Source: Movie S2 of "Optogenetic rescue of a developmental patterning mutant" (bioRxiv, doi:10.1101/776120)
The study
The authors use embryos from trk mutant mothers, which lack the receptor-level signal that normally activates Erk at the two embryo ends. These embryos carry OptoSOS, a tool that activates Ras/Erk where blue light is applied. They vary the place, width and duration of the light and follow development.

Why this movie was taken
It belongs to a series varying the width of the light pattern at the posterior pole. Top ("WT"): wild-type control embryo. Bottom ("150 µm"): OptoSOS-trk embryo given a wide, 150 µm posterior light pattern. Both are live, transmitted-light (DIC) images in grey, with no fluorescent marker. Red bars labelled "GBE length" (GBE = germ band elongation) are drawn overlays. The printed clock runs from 00:00 to 01:46 over 107 frames, most likely hours:minutes, so about 1 min per frame. There is no scale bar; the light duration and embryo orientation are not stated for this movie.

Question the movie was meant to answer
How do tissue movements during gastrulation in the embryo given wide posterior light compare with those in the wild-type embryo?

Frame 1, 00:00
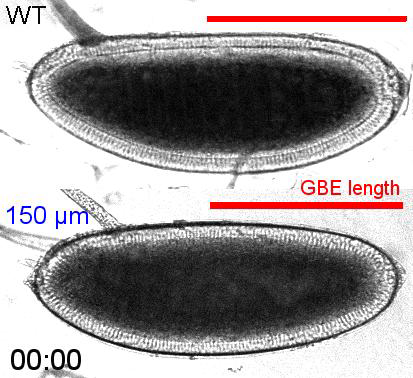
Both embryos are still blastoderms, a single epithelial layer wrapped around opaque yolk, and gastrulation has not begun. The nuclei give the cortical layer its fine radial stripes. In the wild type, a sharp line runs beneath them, probably the furrow front where membrane grows inward to separate the nuclei into tall cells. That line is less distinct in the OptoSOS embryo, which may be slightly younger or just differently focused. The dorsal appendage of the eggshell marks the anterior dorsal side, and the wild type's rounded pole cells, the future germline, sit at the opposite end.

Normally, Trk helps activate the Torso receptor at both poles. Ras/Erk then relieves Capicua repression, switching on *tailless* and *huckebein*. At the posterior, these genes direct Fog- and myosin-driven apical constriction, which folds in the posterior midgut. Meanwhile the trunk germ band lengthens by cell intercalation and moves around the posterior end onto the dorsal side, helped by the pull of the invaginating midgut.

Without Trk, this terminal programme fails; OptoSOS bypasses the receptor. The experiment asks whether an overly wide posterior Erk domain changes the balance between tissue that invaginates and tissue that elongates. Neither embryo shows a fold yet, so this is the baseline.

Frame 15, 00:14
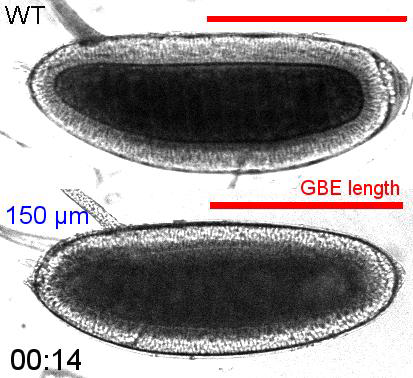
The wild-type embryo is finishing cellularization and probably starting gastrulation. Its basal furrow front moves steadily inward until it meets the yolk, and the cortical layer roughly doubles in depth, leaving tall columnar cells with a crisp basal boundary. This supports reading the earlier line as the furrow front. In other work, microtubule-guided membrane delivery builds the lateral walls while actomyosin at the front helps close the cell bases.

By the end, the wild-type posterior epithelium flattens beneath the pole cells and draws away from the eggshell. This is probably the first apical constriction of the Torso-dependent midgut primordium. The ventral basal edge also blurs, perhaps because mesoderm cells are starting to move, though the furrow itself is not visible.

The OptoSOS embryo lags. Faint lines now lie deeper beneath its cortex, suggesting that its furrow front is advancing too, but its posterior remains rounded. Since it may simply be younger, this delay cannot yet be attributed to altered Erk.

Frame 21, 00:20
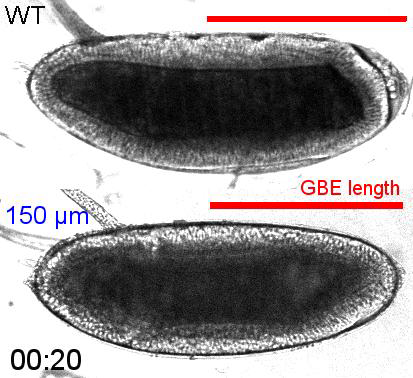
The wild-type embryo is now gastrulating. Its posterior plate, still carrying the pole cells, flattens and tilts dorsally, opening a widening gap beneath the eggshell on its dorsal side while its basal surface pushes the yolk into a sharp corner. This strengthens the earlier reading of the midgut primordium: Fog signalling and apical myosin probably constrict the cell apices, bending the sheet inward. Ventrally, the surface pulls away from the eggshell and the basal edge dissolves, consistent with ventral furrow formation under Twist and Snail. Small dorsal indentations also appear, probably the start of transverse folds.

The OptoSOS embryo is beginning to move too, so its lag is a delay rather than an arrest. Its posterior ventral surface flattens off the eggshell, a pale yolk patch shifts forward, and a dorsal notch about a third back from the head may be an early cephalic furrow. The ventral flattening is probably mesoderm invagination rather than contraction of the widened Erk domain, because an unlit OptoSOS-trk embryo in the companion movie lifts off the eggshell at the same place. It shows no dorsal tilt of its posterior plate yet.

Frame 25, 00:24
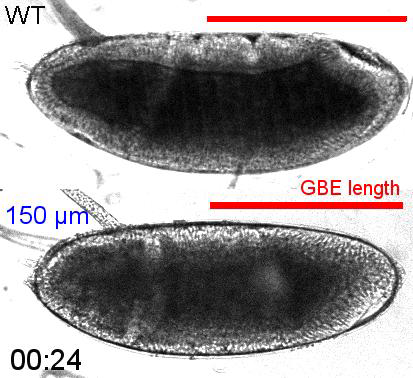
Wild-type posterior morphogenesis has accelerated: the plate swings from the pole onto the dorsal side within four minutes, carrying its pole cells. Ventral and posterior tissue fills the vacated pole and closes the ventral gap, the first clear sign of germ band extension. Cell intercalation probably drives this, and in other work the constricting midgut also pulls on the germ band [PMC4636290]. The dorsal epithelium thickens and its folds deepen. Active transverse folding is probably enough for this, because an unlit OptoSOS-trk embryo in the companion movie forms deep dorsal folds with no plate advancing; the plate may then compress them. A pale band crossing the yolk near the head is probably the cephalic furrow.

In the OptoSOS embryo, the early notch becomes a band spanning dorsal to ventral, strengthening its identification as the cephalic furrow. It appears about as early as the wild type's, so general delay now explains the untilted posterior less well. There, cells look taller, the yolk retreats forward and the posterior ventral gap persists. The widened Erk domain may be contracting without moving dorsally. The pale yolk patch keeps moving forward; a similar patch does so in the companion movie's embryo lit only at its ends, so it is not peculiar to wide light.

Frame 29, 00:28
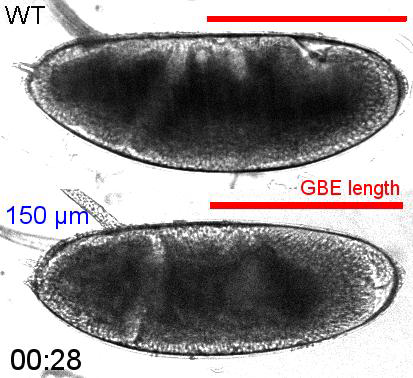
The wild-type midgut primordium is now turning from a tilted plate into a pocket while the germ band advances behind it. The plate keeps sliding forward along the dorsal side and sinks into a shallow hollow holding the pole cells; a steep front wall is visible at 00:28. Apical constriction probably deepens the hollow, while germ band extension pushes from behind and fills the posterior. The dorsal folds and cephalic furrow now reach into the yolk as pale bands. Focus changes in the wild-type view at 00:28, so part of the step from shallow hollow to steep-walled cup may be a new optical plane.

In the OptoSOS embryo, the cephalic furrow deepens, but the posterior moves differently. Its epithelium becomes a broad zone of very tall cells, the yolk retreats further, and the posterior ventral gap gives way to one at the pole itself, containing rounded cells that are probably pole cells. This fits contraction across the widened Erk domain, pulling inward along the long axis rather than tilting dorsally so far. Ahead of the tall cells the dorsal epithelium shows only faint, shallow dips, far weaker than the wild-type folds. The pale yolk patch spreads and fades, perhaps as displaced yolk flows forward.

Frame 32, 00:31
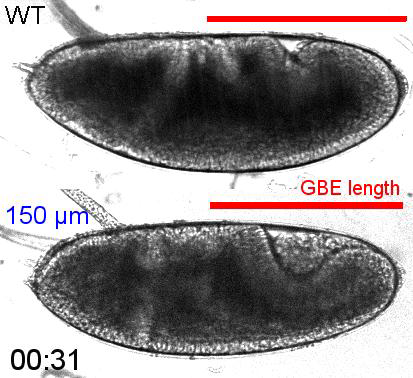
The OptoSOS posterior has now buckled into a deep, broad dorsal cup, so its dorsal swing comes late rather than not at all. At 00:29 the gap at the pole shifts dorsally. By 00:30 a steep front wall and curved floor enclose rounded, granular material, and other tissue fills the pole behind. The mouth spans roughly a fifth of the egg length and the floor sinks more than a quarter of the egg's height. The contents probably include pole cells, perhaps with the cup's side wall seen face-on. Widespread apical constriction may have stored tension that was released by buckling. The eggshell and its appendage show no focus jump at this step and the cephalic furrow stays in place, so the change is probably a real tissue movement, although part of the wall may have swung into view from the side.

The wild-type cup advances and deepens more steadily into a narrow V, its mouth under a tenth of the egg length at 00:31, while the dorsal folds ahead crowd together. The OptoSOS front wall now lies slightly farther forward, yet this need not mean more germ band extension: a wider Erk domain probably recruits more tissue into the pocket itself.

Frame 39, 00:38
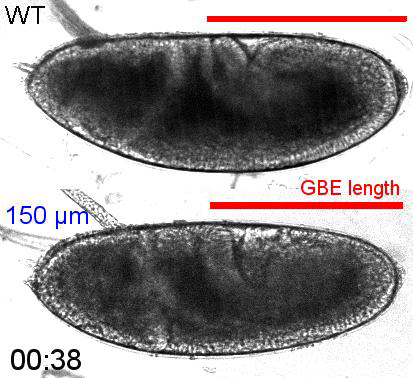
Germ band extension now carries the midgut pocket forward in both embryos, and the OptoSOS embryo keeps roughly the same pace. In the wild type, the narrow cup slides steadily along the dorsal side while its mouth tightens. The dorsal epithelium ahead is squeezed into a rounded lobe against the nearest fold, and a pale arc of internalized tissue bulges into the yolk below. Intercalation behind the pocket and contraction within it probably share the work.

The OptoSOS cup's front wall also advances and stands more upright, its tall cells bending around the yolk as a thick band. Its broad floor narrows and fades as germ band tissue moves in behind, while bright, rounded cells remain just beneath the eggshell, perhaps including pole cells not yet enclosed. Closure therefore looks less orderly than in the wild type, but the wide Erk domain has not blocked extension so far. The ventral end of its cephalic furrow sharpens and shifts backward, so the furrow now slants, perhaps pulled by the trunk.

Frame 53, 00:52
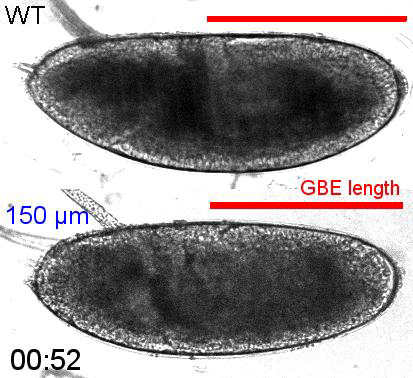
The midgut pockets finish closing while germ band extension carries them forward, and the OptoSOS cleft now outpaces the wild type's. In the wild type, the V-shaped mouth narrows to a short slit that moves forward a little, then nearly stops. A pale rounded mass spreads into the yolk beneath, probably the internalized midgut and its pole cells. This fits the usual fast-to-slow transition of extension as intercalation wanes.

The OptoSOS cleft travels farther, about 14% of the egg length in this interval, but it too loses more than half its speed after about 00:44. Its cephalic furrow stays nearly in place dorsally, so the epithelium between them is squeezed and the yolk ahead narrows to a dark band. The gap over the pocket disappears by about 00:47 as granular tissue becomes continuous beneath the eggshell, so closure is largely completed despite its earlier disorder. The cephalic furrow's ventral fold also fades, perhaps unfolding, and a thin gap opens between the epithelium and the eggshell at the posterior pole.

The wide Erk domain clearly permits extension, though the cleft's lead may reflect a larger pocket rather than a longer germ band.

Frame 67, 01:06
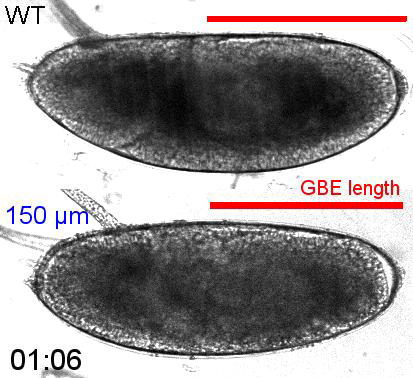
Germ band extension has entered its slow phase in both embryos. In the wild type, the slit over the midgut pocket creeps slightly forward, while the front of the pale internal mass advances by only 2 to 3% of the egg length. The midgut primordium is probably still growing inward as intercalation wanes. The ventral basal edge blurs as the layer thickens, perhaps from mesoderm spreading and cell division. A ventral crease near the head opens briefly, then persists as an oblique line, possibly the cephalic furrow's ventral end.

The OptoSOS cleft stalls at the start of the interval, then becomes shallow: its deep part disappears by about 00:59, but a faint surface line stays at the same place. The cephalic furrow and squeezed yolk band also lose definition, probably through unfolding, though focus may contribute. The posterior gap between epithelium and eggshell widens to a clear crescent, and a dorsal gap appears late; residual tension is one possible cause.

The OptoSOS "lead" now looks doubtful: the fixed GBE bars are nearly equal, and the cleft stalled beyond its bar. It was probably a fold or pocket edge ahead of the germ band tip, not the tip itself.

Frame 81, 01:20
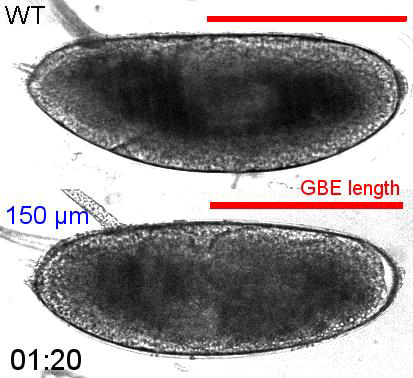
Both germ bands now appear to be near full extension, with tissue around their tips reshaping and only creeping forward. In the wild type, the dorsal slit closes and the gap beneath the eggshell disappears, while the pale mass in the yolk becomes more ring-like, perhaps because the internalized midgut is rounding up; its front advances by about 3% of the egg length. The ventral oblique crease persists.

In the OptoSOS embryo, two dorsal clefts stand out from about 01:11. The front one is the stalled pocket cleft deepening again in the same place. The rear one slides forward by about 3% of the egg length, and by 01:20 the two flank a wedge of granular tissue, with the rear one curving around a rounded shoulder close to the front of the GBE bar. This shoulder is probably the germ band tip, with dorsal tissue folded against it, which supports doubting the earlier "lead": the tip arrives at the bar from behind, while the old cleft lies ahead of it.

A pale ventral yolk region expands backward to a sharp edge, perhaps as internal tissue displaces yolk. The posterior gap persists, but a near-normal germ band length suggests that the wide Erk domain has not prevented extension.

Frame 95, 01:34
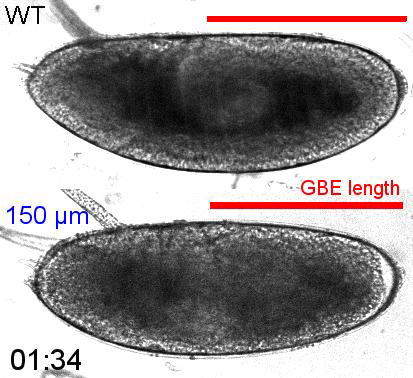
Both germ bands appear to hold near full extension, so the change is now internal remodelling rather than further lengthening. In the wild type, the pale internal mass barely advances, but its front gains a crisp, curved rim against the dark yolk and a rounded ring persists inside it. The internalized midgut is probably settling into a compact sac, perhaps holding the pole cells. The ventral oblique crease fades by 01:34; a shallow fold may be relaxing there, or slipping out of focus.

In the OptoSOS embryo, the two dorsal clefts converge into a narrow Y by about 01:27, pinching the granular wedge between them, then become faint by 01:34. The rounded shoulder behind them stays near the front of the GBE bar, supporting its reading as the germ band tip, with dorsal tissue compressed ahead of it. The pale ventral yolk loses its sharp edge, probably as yolk mixes or redistributes. The posterior gap persists without visible retraction of the germ band tip, so the near-normal extension is maintained.

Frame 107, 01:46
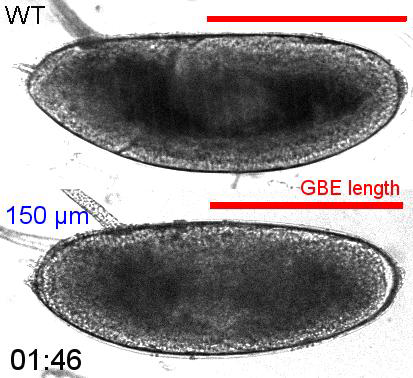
Both embryos end the movie with their germ bands near full extension and show no visible retraction. In the wild type, the curved rim of the internal mass can be followed up to the dorsal surface. It has kept creeping forward and now lies about 8% of the egg length ahead of the front of the GBE bar, so it probably marks the yolk-facing edge of tissue ahead of the germ band tip, or slow late movement of the tip region, rather than the point the bar records. The inner ring softens, through remodelling or focus. The ventral oblique crease returns by 01:46, so its earlier fading was not a lasting relaxation of the fold.

In the OptoSOS embryo, the merged dorsal cleft remains as a faint surface line beside the front of the GBE bar until about 01:41, so the tip holds its position that long. It is then lost as the surface layer becomes more uniform. The posterior gap gradually thins to a narrow crescent as the epithelium spreads back toward the eggshell, perhaps as tension eases or internal tissue expands.

Overall, the embryo given wide posterior Erk made a larger, broader and less orderly invagination but reached a nearly wild-type GBE length, arguing against a strict trade-off between invagination and extension, at least in this one embryo.

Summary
At 00:00 both embryos are blastoderms around yolk. Normally Torso, acting through Ras/Erk, switches on *tailless* and *huckebein* at the posterior, so midgut cells constrict apically and fold inward while the germ band lengthens by intercalation. In the wild type, cellularization finishes near 00:14. The posterior plate tilts by 00:20, swings dorsally by 00:24, and becomes a pocket that germ band extension carries forward. Its mouth narrows to a slit by 00:52, and a pale mass, probably internalized midgut, presses into the yolk.

The OptoSOS embryo bypasses the missing receptor signal. Its cephalic furrow appears about when the wild type's does, yet its posterior stays untilted at 00:24, with very tall cells. A broad dorsal cup, its mouth about a fifth of the egg length, forms around 00:29–00:31, moves forward with the germ band at the wild-type pace until 00:38, and is largely closed by about 00:47. From about 00:53 tissue only creeps forward in both; neither germ band visibly retracts by 01:46.

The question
Largely answered for this pair. Wide posterior Erk supports the same sequence of movements as in wild type: posterior invagination, forward movement of the pocket, closure and germ band extension. The main difference is a much larger invagination: at 00:31 the OptoSOS mouth is more than twice as wide as the wild type's. Final extension is nearly normal: the authors' bars differ by about 3%, and the OptoSOS tip, marked by a dorsal cleft, reaches its bar by 01:20 and stays there until about 01:41. The unlit OptoSOS-trk embryo in the companion movie forms no comparable early cup, so the cup depends on light. The late dorsal swing cannot be assigned to Erk width: the companion embryo lit only at its ends also takes about ten minutes from cephalic furrow to dorsal pocket. One embryo per condition and no cell markers mean that invaginated cells cannot be counted.

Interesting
1. The OptoSOS posterior buckles abruptly at 00:29–00:30 after several minutes of cell heightening, with no focus jump in the eggshell. Contraction over a wide domain may build tension before the sheet folds. Moderate confidence, as tissue may also have swung into view from the side. Test by imaging myosin and membranes, with laser cuts before buckling.

2. The wild-type dorsal epithelium folds deeply, while the OptoSOS one makes only faint dips despite having a cephalic furrow. The advancing plate is not needed for these folds, because the unlit OptoSOS-trk embryo forms them without one, and the end-lit embryo has them too. Wide Erk may therefore alter dorsal fates or pull the fold region taut. Moderate confidence, from single embryos. Test by staining for dorsal fold regulators across light widths, and by relaxing the contracting domain with laser cuts.

3. The OptoSOS posterior epithelium begins to leave the eggshell before 00:52, the gap is widest around 01:30–01:40, and a crescent remains at 01:46. The end-lit companion embryo shows only a small, brief gap. Excess internalized tissue or lingering tension could shorten the embryo, though fluid loss is possible. Low confidence. Test by tracking embryo volume and midgut size with light-sheet imaging, including illuminated controls without OptoSOS.

